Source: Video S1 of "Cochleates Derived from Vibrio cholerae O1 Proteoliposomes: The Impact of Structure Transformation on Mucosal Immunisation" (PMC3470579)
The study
The authors take proteoliposomes (vesicles of lipid, protein and lipopolysaccharide) from Vibrio cholerae O1 El Tor Ogawa, strain C7258, and dialyse them against calcium to make microscopic tubular particles called AFCo2. They examine how these particles are organised and test them as a mucosal vaccine adjuvant in mice. Cochleates are generally described as lipid bilayer sheets rolled up with calcium.

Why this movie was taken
It is part of an in vitro test of AFCo2 in EDTA, which binds calcium. Here the EDTA is 25 mM. The sample is cell-free: no living cells, no fluorescent marker and no colour code. It is a single light microscopy view; the methods give 400× magnification and a video camera on the microscope. The tubular objects are AFCo2. The paper does not identify the bright straight line or the small specks. No clock or scale bar is visible in the two frames seen, and the frame interval is not stated.

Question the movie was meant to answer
What, if anything, happens to the shape, size and appearance of AFCo2 particles over time in EDTA?

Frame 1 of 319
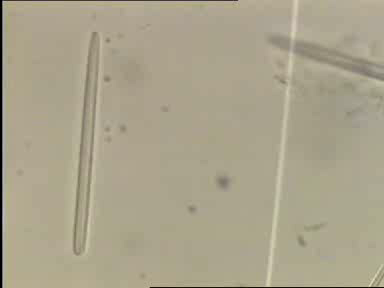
The AFCo2 particles are cell-free tubules built from *Vibrio cholerae* outer-membrane material: lipid, protein and lipopolysaccharide that began as proteoliposomes and reorganised during dialysis against calcium. In cochleates generally, calcium bridges negatively charged groups on facing bilayers, cancelling their repulsion and squeezing out water, so the sheets pack tightly and roll up. Here the likely binding sites are phosphates of anionic phospholipids and of lipopolysaccharide. EDTA binds calcium far more tightly than these groups do, so 25 mM tests whether calcium holds the tubules together. If it does, they might loosen, swell, unroll or break down into vesicles; if the calcium is inaccessible or other forces dominate, they should persist.

At this point the tubules still look intact. The one in focus is straight and slender, with smooth, nearly parallel edges, a paler interior and closed-looking ends, and shows no obvious fraying or swelling. The contrast is refractive, so the paler interior does not prove a hollow core, and individual bilayers cannot be resolved. A second tubule lies out of focus, so its thick, soft edges say little about its condition. The surrounding specks could be small AFCo2 fragments, residual proteoliposome aggregates or debris. How long EDTA has already been acting is unknown, so this may not be an untreated baseline.

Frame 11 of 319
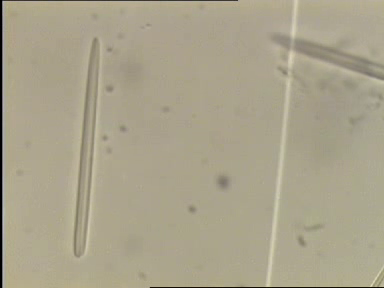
The in-focus AFCo2 tubule may be starting to lose material or contract from one end. Its tapered end recedes steadily and looks more pointed, while the opposite end shifts slightly the same way, so the tubule slides a little and shortens by only about 1–2%. A slight tilt could mimic this. It does not swell, fray or visibly unroll. If the shortening is real, EDTA is probably stripping calcium first where bilayer edges are exposed, letting lipid and protein leave in pieces too small to resolve.

The second tubule's tip also pulls back slightly, but its sharper edges reflect better focus and cannot show thinning. Specks beside the first tubule drift along it, farther than the tubule itself moves, while others nearby stay exactly fixed, as dirt in the optics or material stuck to the glass would. Fragments under the second tubule move in differing directions. Local fluid flow explains this best, and no speck is seen detaching from a tubule.

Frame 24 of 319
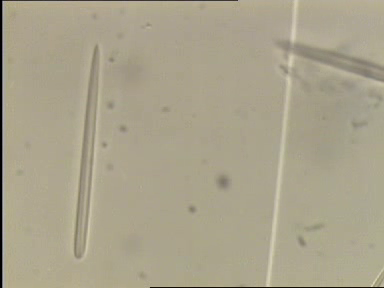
The in-focus AFCo2 tubule is probably now eroding, and the tapered end shows it best. That tip recedes gradually and narrows to a needle point, while the blunt end shifts only slightly the same way, so the tubule shortens by another 2–3%. Sliding cannot explain the shortening or sharpening, though a small tilt might contribute.

EDTA need not attack the tip first, as I suggested earlier: if calcium leaves the outer bilayers all over, their lost cohesion could release membrane everywhere, and a slender taper would retreat lengthwise faster than the shaft visibly thins. The shaft shows no clear swelling or unrolling, favouring gradual surface loss over wholesale loosening.

The second tubule shifts sideways while its tip retreats and becomes more pointed, consistent with the same process, but blur leaves this uncertain. Specks beside the first tubule still drift toward its blunt end at unequal rates, which fits flow past the glass rather than visible shedding.

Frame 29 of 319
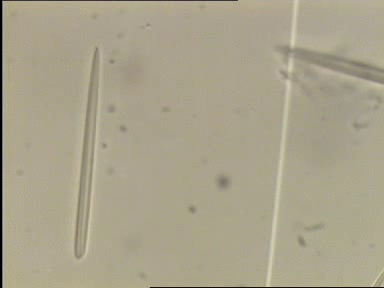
The in-focus AFCo2 tubule keeps losing length, and the case for real material loss is now stronger: its tapered tip recedes by about another 1% of tubule length while its blunt end stays essentially in place, which rules out sliding as the cause. The tip retreats gradually and stays needle-like, without snapping, fraying or unrolling. This fits EDTA removing calcium from exposed bilayers so that lipid, protein and lipopolysaccharide leave in pieces too small to resolve. The shaft shows no measurable thinning over these few frames, so tip-first attack and slow erosion of the whole surface both remain possible.

The second tubule mainly pivots, its free tip swinging toward the fragments beside it farther than its shaft moves. Those fragments shift the same way by unequal amounts, so local flow is probably turning it. This swing weakens the second tubule's tip retreat as evidence of dissolution. Some specks beside the first tubule also drift while a neighbour stays fixed, again without visible shedding.

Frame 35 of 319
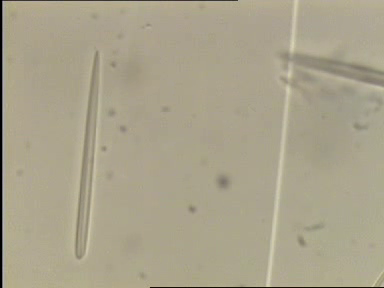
The in-focus AFCo2 tubule goes on eroding at about the same pace: its tapered tip recedes by roughly another 1.5% of tubule length while the blunt end moves very little. The loss shows no sign of stalling, so EDTA is probably still in excess and the newly exposed bilayers are as vulnerable as those already lost.

The tip stays needle-sharp as it retreats. That leans toward slow loss over the whole surface, since attack confined to the tip would more likely blunt it. On so slender a taper, this retreat would thin the shaft by only about a tenth as much, too little to see here, so the unchanged shaft does not argue against it.

The second tubule keeps pivoting, its tip swinging farther than its shaft. The nearest fragment travels with the tip while a more distant one barely moves, so they may share local flow or be loosely attached. Neither tubule visibly swells, unrolls or sheds pieces.

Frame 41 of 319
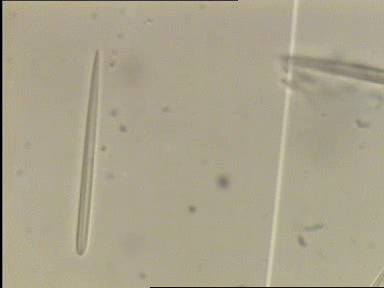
The in-focus AFCo2 tubule keeps shortening, by nearly another 2%, and the loss is still at the tapered end: for most of the interval that tip recedes while the blunt end holds still. In the last step the whole tubule then slips back toward its tip, so the tip ends near where it started and the blunt end looks withdrawn. Without the frames between, this slip would be mistaken for loss at the blunt end, so length is a safer measure of dissolution than where the ends lie.

The second tubule, the bent fragment and the small specks make the same late step by similar distances, while a few specks and the bright line stay fixed. A movement of the whole slide explains so uniform a step better than local flow, and the fixed specks are then probably marks in the optics. Before that step the second tubule and the fragments at its tip were still drifting together. Continued shortening fits calcium removal by EDTA, with bilayer material leaving unresolved. The tubule remains smooth-edged, without visible swelling, unrolling or fragment release.

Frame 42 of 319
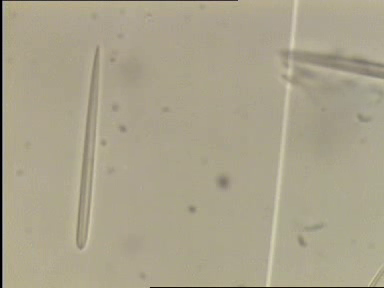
The AFCo2 tubules show no measurable change in structure over this single-frame step; they are carried along intact. Both ends of the in-focus tubule move toward its tapered tip by nearly the same distance, about 2.5% of its length, so its length is unchanged within measurement error. That does not mean EDTA has stopped acting, because the slow loss seen so far would be too small to detect over one frame.

The second tubule, its attached-looking fragments, the bent fragment and several tiny specks shift by almost the same amount in the same direction. Local flow would probably move objects of such different size and depth unequally, so a further slight movement of the whole slide is the likelier cause. Changes in length remain the more reliable evidence of dissolution than end positions.

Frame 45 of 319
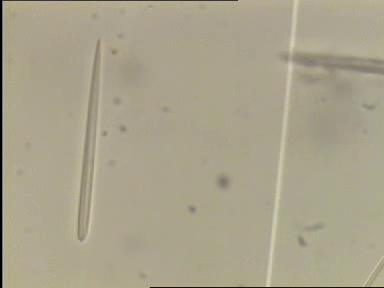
The in-focus AFCo2 tubule stays structurally intact but is carried toward its tapered tip, mostly in one abrupt step at the end of the interval. Its blunt end moves slightly farther than the tip, so the tubule shortens by at most about 1%. That is consistent with continued slow erosion by EDTA but close to the measurement limit.

The second tubule behaves differently: in the same step it turns, its free tip dropping toward the fragments while its shaft rises, and it looks slimmer. The debris beneath the tip is rearranged, and the small hooked piece is no longer distinguishable. Probably the tubule rolled or tilted, pressing loose membrane against its side or taking it out of focus, so neither the slimming nor the lost piece is good evidence of dissolution.

The bent fragment also travels farther than the first tubule. My earlier slide-movement explanation therefore cannot account for this step alone; local flow or uneven release from the glass must contribute.

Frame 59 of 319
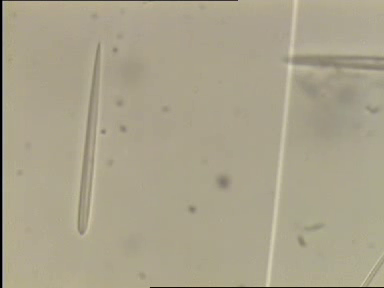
The in-focus AFCo2 tubule has shortened by about 5%, and sliding cannot account for that, because its two ends draw toward each other. The order of events, however, probably mixes loss with sliding. The blunt end moves inward first while the tapered tip stays put or even advances slightly, and over those same frames several nearby specks also shift toward the tapered end; later, when that shift stops, the blunt end stops too and the tip recedes again. A small slide toward the tip could therefore hide tip loss early and exaggerate loss at the blunt end, so this interval does not show that the blunt end has begun to erode. EDTA is probably still freeing membrane at a pace similar to, or slightly faster than, before, and the shaft stays smooth without clear thinning, swelling or unrolling.

The second tubule swings until nearly level and comes into better focus, revealing two dark edges around a paler interior, so its slimmer look is not evidence of erosion. Blurred material beneath it moves away while a small piece stays at its side; flow or loosening could separate them.

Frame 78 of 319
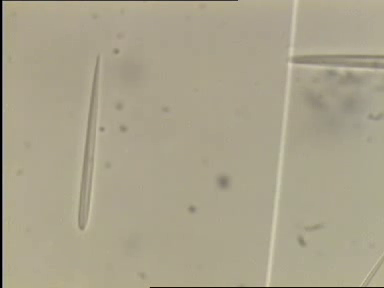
The in-focus AFCo2 tubule is dissolving faster: it loses about 9% of its length, and the average loss per frame is now clearly above the earlier pace. The tapered tip recedes throughout, accounting for about three-quarters of the shortening, while the blunt end barely moves at first and withdraws mostly near the close. The shaft may be very slightly slimmer, near the measurement limit, as slow surface loss would predict. Such loss alone should hardly shift a rounded end, so the blunt-end withdrawal suggests either extra attack at exposed membrane edges or sliding toward the tip. The speed-up could mean that EDTA reaches more calcium as bilayers loosen, but it could also be geometry: as the taper grows longer and finer, the same surface loss erases more length.

The second tubule's tip also draws back, but the material beneath it drifts the same way, so flow may explain much of this. A clear gap opens between its now cleaner side and that debris: loosely attached membrane probably separates or comes into focus. Neither tubule visibly swells or unrolls.

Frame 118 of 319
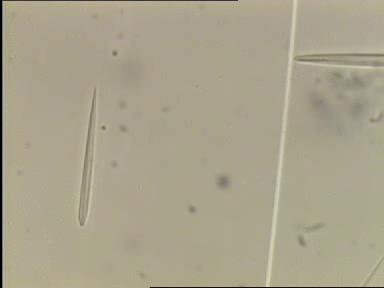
The in-focus AFCo2 tubule has lost about a fifth of its remaining length, with the average pace of the last interval sustained, so EDTA does not appear to be running out. The tapered tip accounts for roughly nine-tenths of the loss and retreats faster after a slow start, while the blunt end withdraws slightly early on and then nearly stops. The needle-like tip forms successively from what was thicker tubule.

The blunt half thins as well, by about a fifth of its width. Improving focus may add a little to this, but the shaft of the second tubule farther back keeps nearly its full width over the same frames. This favours EDTA stripping calcium along the whole surface: on a long, fine taper, even slight surface loss makes the tip retreat many times faster than the shaft narrows, so the one-sided shortening does not require faster attack at the tip.

The second tubule's front looks slimmer and more pointed, but better focus and the similar drift of nearby debris leave its loss uncertain. Neither tubule visibly swells, unrolls or sheds fragments, so released material probably leaves in pieces below resolution.

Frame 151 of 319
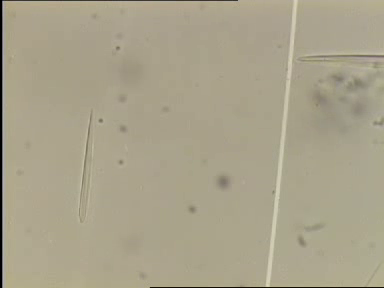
The in-focus AFCo2 tubule keeps dissolving, losing nearly another fifth of its remaining length, though the loss per frame is about 15% lower than before. The tapered tip recedes throughout and supplies about 85% of the loss, while the blunt end creeps inward only slightly. The tip stays sharp and the shaft does not swell or unroll, which fits membrane leaving in unresolved pieces. The shaft narrows by another 5–10% before a late focus shift, so EDTA is probably still stripping calcium along the whole surface; the sudden paling and slimming at the focus shift itself is poor evidence of thinning.

A third tubule, cut off at the edge of the view, behaves alike: its two-edged shaft narrows to little more than one line before the focus shift, and its tapered end then draws back into view. This makes erosion less likely to be peculiar to one tubule.

The second tubule now gives better evidence of erosion: its tip withdraws slowly while most of the blurred material beneath it stays nearly in place, so shared drift no longer explains the retreat. Its other end lies out of view, leaving sliding possible, and its abrupt slimming comes with the focus shift.

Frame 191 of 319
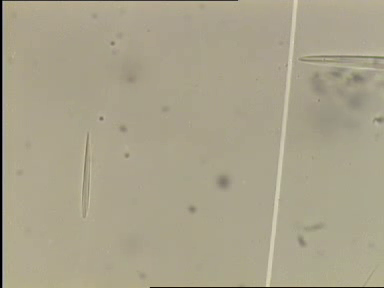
The in-focus AFCo2 tubule keeps dissolving, losing nearly a quarter of its remaining length without a pause. The tapered tip supplies about 80–85% of the loss. It recedes against the drift of several nearby specks, so passive transport in that direction does not explain it. The blunt end creeps inward, the same way those specks move, so part of its withdrawal may be sliding. Loss per frame may be slightly lower than before: perhaps local EDTA is becoming less effective, or the tip now cuts into thicker, more tightly packed membrane. The shaft looks a little slimmer and turns slightly, but does not swell or unroll, consistent with calcium loss freeing unresolved pieces.

The second tubule's tip draws back only slightly while the debris beneath it shifts mainly toward its side, again arguing against shared drift. A faint mark across this tubule stays put; if it belongs to the membrane, sliding is unlikely, but it could be an optical mark. Its thicker tip probably erodes more slowly lengthwise.

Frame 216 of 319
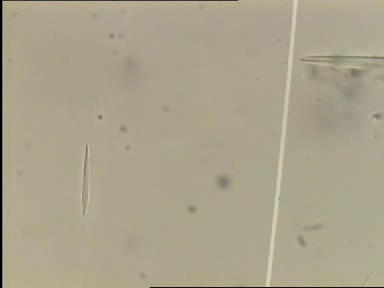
The in-focus AFCo2 tubule keeps dissolving, losing about 17–18% of its remaining length. The loss per frame falls by another 15% or so, a gradual slowing rather than a stall. EDTA need not be running out: the remnant is becoming stubbier for its length, and on a steeper taper the same surface loss erases less length. The tapered tip supplies roughly 80% of the loss, again against the drift of several nearby specks. The blunt end withdraws a little and now looks narrower, giving the tubule a spindle shape. Sliding could move that end but would not sharpen it, so membrane is probably leaving from both ends and the surface, though tilt might contribute. No swelling or unrolling appears. The third tubule, at the edge of the view, is now a thin line whose pointed end also recedes.

The second tubule's tip retreats hardly at all and its front shows no measurable thinning. Blurred material beneath it drifts against its side and obscures part of the outline, so its erosion has at least become too slow to see here.

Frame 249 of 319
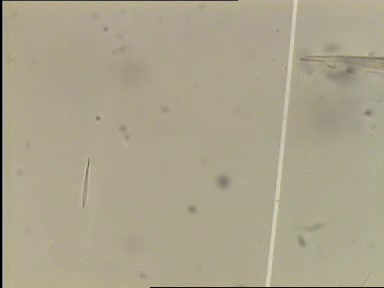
The in-focus AFCo2 tubule is now plainly thinning as well as shortening. It loses nearly 30% of its remaining length at about the same absolute rate as before, so EDTA shows no sign of running out. The tapered tip supplies about two-thirds of the loss; the blunt end contributes more than before, mainly late, and becomes almost as sharp. The shaft loses about a third of its width and shrinks from two edges around a paler interior to little more than a single dark line, while a nearby speck stays sharp, so defocus is an unlikely cause. Calcium is therefore probably being stripped along the whole surface, freeing bilayer material in unresolved pieces. The tubule tilts slightly, but too little to explain this.

The second tubule's tip stays in place. The blurred material that lay beneath it keeps drifting toward it and begins to cross its outline: some closes against its near side, a blurred patch appears on the opposite side, and pale streaks break up the shaft's edge where they overlap. The front looks slimmer only while this material covers it, so neither thinning nor unrolling of this tubule can be read from these frames.

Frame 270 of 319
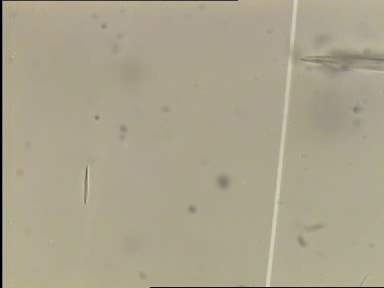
The in-focus AFCo2 tubule keeps dissolving, losing nearly a quarter of its remaining length in a steady decline. Both ends now draw inward; the end facing the nearby pair of specks supplies about 60–65% of the loss. That is what a thin, double-tapered remnant should do if EDTA strips calcium over its whole surface, because slight thinning erases length at either taper. The absolute pace is similar to, or slightly below, that of the last interval, so EDTA has probably not run out. The tubule also pivots slightly, and no fragment visibly breaks away.

The second tubule does not shorten visibly and its tip stays in place. Out-of-focus material that had been rising from one side passes across its shaft and begins to emerge along the opposite edge as a fuzzy band, while another blurred patch moves away the same way. The band's path is continuous with the approaching debris, so it is probably loose material carried past the tubule at another depth, not outer membrane loosening from it.

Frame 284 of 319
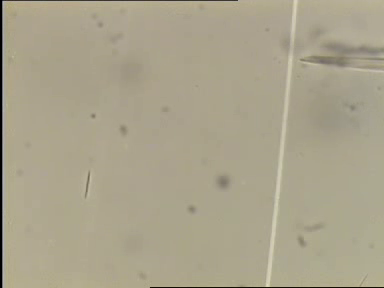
The in-focus AFCo2 tubule is disappearing faster. It loses nearly 30% of its remaining length, and the loss per frame is about 1.4 times that of the last interval. Both ends draw inward almost equally, so sliding cannot explain this, and the slight pivot is too small to matter. The faster loss suggests that EDTA is not running out. Even a constant rate of surface loss would shorten a spindle faster near the end, as its fuller, more even middle becomes thin throughout. The remnant stays a straight dark line, without visible breakage.

The second tubule's tip stays in place. The fuzzy band moves clear of its edge, leaving a gap and a clean two-edged shaft that shows no missing layer, as expected if the band only drifted across it. A further patch of material now moves over the front. Nearby specks drift in the same general direction, so flow is probably carrying this loose material past the tubule.

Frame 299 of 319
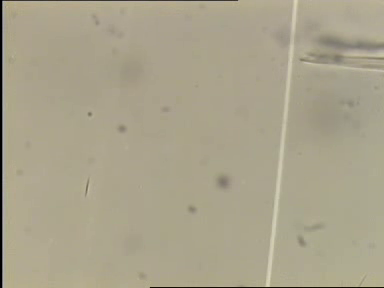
The in-focus AFCo2 tubule is close to vanishing: it loses about another third of its remaining length, and the remnant becomes a thinner, fainter line. The end facing the nearby speck pair supplies about four-fifths of the loss, receding against the specks' drift, while the opposite end barely moves. EDTA is probably still freeing bilayer material in unresolved pieces, without visible breakage. The absolute loss per frame is a little lower than in the last interval, so the end-stage acceleration I proposed is not yet sustained; with such faint ends, part of that change may be measurement error.

The second tubule's tip stays in place, but its front looks split: a pointed edge persists while irregular material beside it separates across a pale notch. That material is the same patch that has been drifting up from the other side, and the fuzzy band ahead of it moves the same way, so it is probably loose debris sliding off the front and not the tubule's own layers peeling. Farther back, the shaft remains intact.

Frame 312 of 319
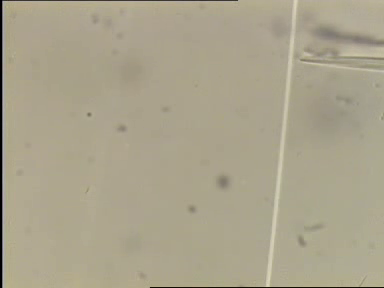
The in-focus AFCo2 tubule is almost gone: it loses two-thirds to three-quarters of its remaining length, leaving a short, faint sliver. Both ends draw inward, and the end facing the speck pair supplies nearly three-quarters of the loss. Loss per frame is about 1.7 times that of the last interval, so an end-stage acceleration now looks plausible again. As EDTA removes calcium over the whole surface, the last bilayers probably become thin along their length almost together. Fading contrast may exaggerate the shortening, since membrane below resolution would no longer show. The remnant also swings one way and back, as flow or Brownian motion could turn so small a piece, but it neither unrolls nor visibly breaks.

The second tubule's tip stays in place while the irregular material drifts clear of its side, uncovering an intact, pointed front with no sign of peeled layers. Why this tubule persists is not shown. Its shaft was only slightly wider than the first tubule's, so a larger store of membrane is a doubtful explanation; a local shortage of free EDTA near its debris, or tighter packing, are guesses that would fit.

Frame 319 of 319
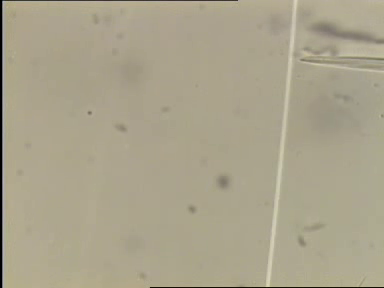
The in-focus AFCo2 tubule has now disappeared from view. Its last sliver fades to a barely visible trace, persists so for a few frames and is then lost for good; the abrupt drop at the start coincides with a refresh of the video compression, so the final loss was probably more gradual than it looks. Nearby specks stay visible and move only slightly, so defocus or flow is an unlikely cause. No sheet, swollen vesicle or fragment is left at the site, so the lipid, protein and lipopolysaccharide have probably dispersed in pieces too small to resolve.

The second tubule persists with its tip in place and its two edges intact, while the loose material and the fuzzy band drift slightly farther away. Its shaft is still close to the width it had when it first came into focus, though the first tubule lost a similar width completely. Erosion therefore differs between tubules in the same field, and greater thickness alone cannot explain it. Across the movie, gradual erosion without clear unrolling supports calcium holding the bilayers together, but without an EDTA-free comparison here, that cause remains inferred.

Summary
AFCo2 tubules are lipid, protein and lipopolysaccharide from *Vibrio cholerae* outer membrane. In cochleates generally, calcium bridges negatively charged bilayers and holds them rolled tightly together. EDTA binds that calcium, so the bilayers should repel each other, take up water and disperse. Times are frame numbers, because the interval is unknown.

At frame 1 the in-focus tubule is smooth and slender. It shortens by about 8% by frame 41, with one end tapering to a needle, and by nearly 40% by frame 118, when its blunt half has also thinned by roughly 30%. By frame 249 almost four-fifths of its length is gone and only a thin, double-tapered line remains. It fades out at about frame 316. Length loss per frame roughly doubles by frames 60–120, falls by about a third by frame 216, and rises again near the end. Steady surface loss on a changing taper could give this course, so it is not evidence that EDTA runs out. No swelling, unrolling or breakage appears, so membrane probably leaves in unresolved pieces. A third tubule at the edge of the view thins and shortens in a similar way. The second tubule's tip recedes more and more slowly and stops by about frame 216, and its shaft stays nearly full width. Loose material drifts across it, from one side to the other, but is not seen to come off it.

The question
In 25 mM EDTA, one AFCo2 tubule shortens, tapers, thins and disappears while keeping smooth edges. The movie answers this clearly for that tubule: frames 1, 41 and 118 show shortening and tapering, frames 78 to 249 thinning, and frame 319 its absence while nearby specks remain visible. For AFCo2 generally the answer is partial. The third tubule agrees, but most of it is out of view. The second survives, and its changes are confounded by early defocus, drift, overlying debris and an end out of view. The movie does not prove that calcium removal is the cause, because it includes no EDTA-free or calcium-saturated EDTA control. It also gives no real-time rate and does not identify the products.

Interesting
1. The in-focus tubule shortens mainly from one end until late, while its shaft thins along its length. Even surface loss on a slender taper would do this, because slight thinning there erases much length; faster attack at that end could add to it. I am confident of the asymmetry and the thinning, less so of the cause, since focus, sliding and flow contribute. Time-lapse of anchored tubules, with width and length measured together, would test it.

2. The tubule leaves no visible sheet or large vesicle. In phosphatidylserine cochleates, EDTA is reported to give back large vesicles [PMC10512065], so this membrane, rich in protein and lipopolysaccharide, may instead return to proteoliposome-sized vesicles or smaller aggregates. I am fairly sure no large product stays at the site, but its identity is a guess. Light scattering and electron microscopy of samples taken during dissolution would show it.

3. Tubules differ in survival. The second tubule keeps most of its width while the first, of similar starting width, vanishes and the third shrinks to a short, thin line. Thickness alone therefore does not set lifetime. Local EDTA, perhaps depleted near the debris, calcium content or packing could matter. My confidence in the cause is low with so few tubules. Measuring width loss in many tubules, with and without gentle flow of fresh EDTA, would test it.

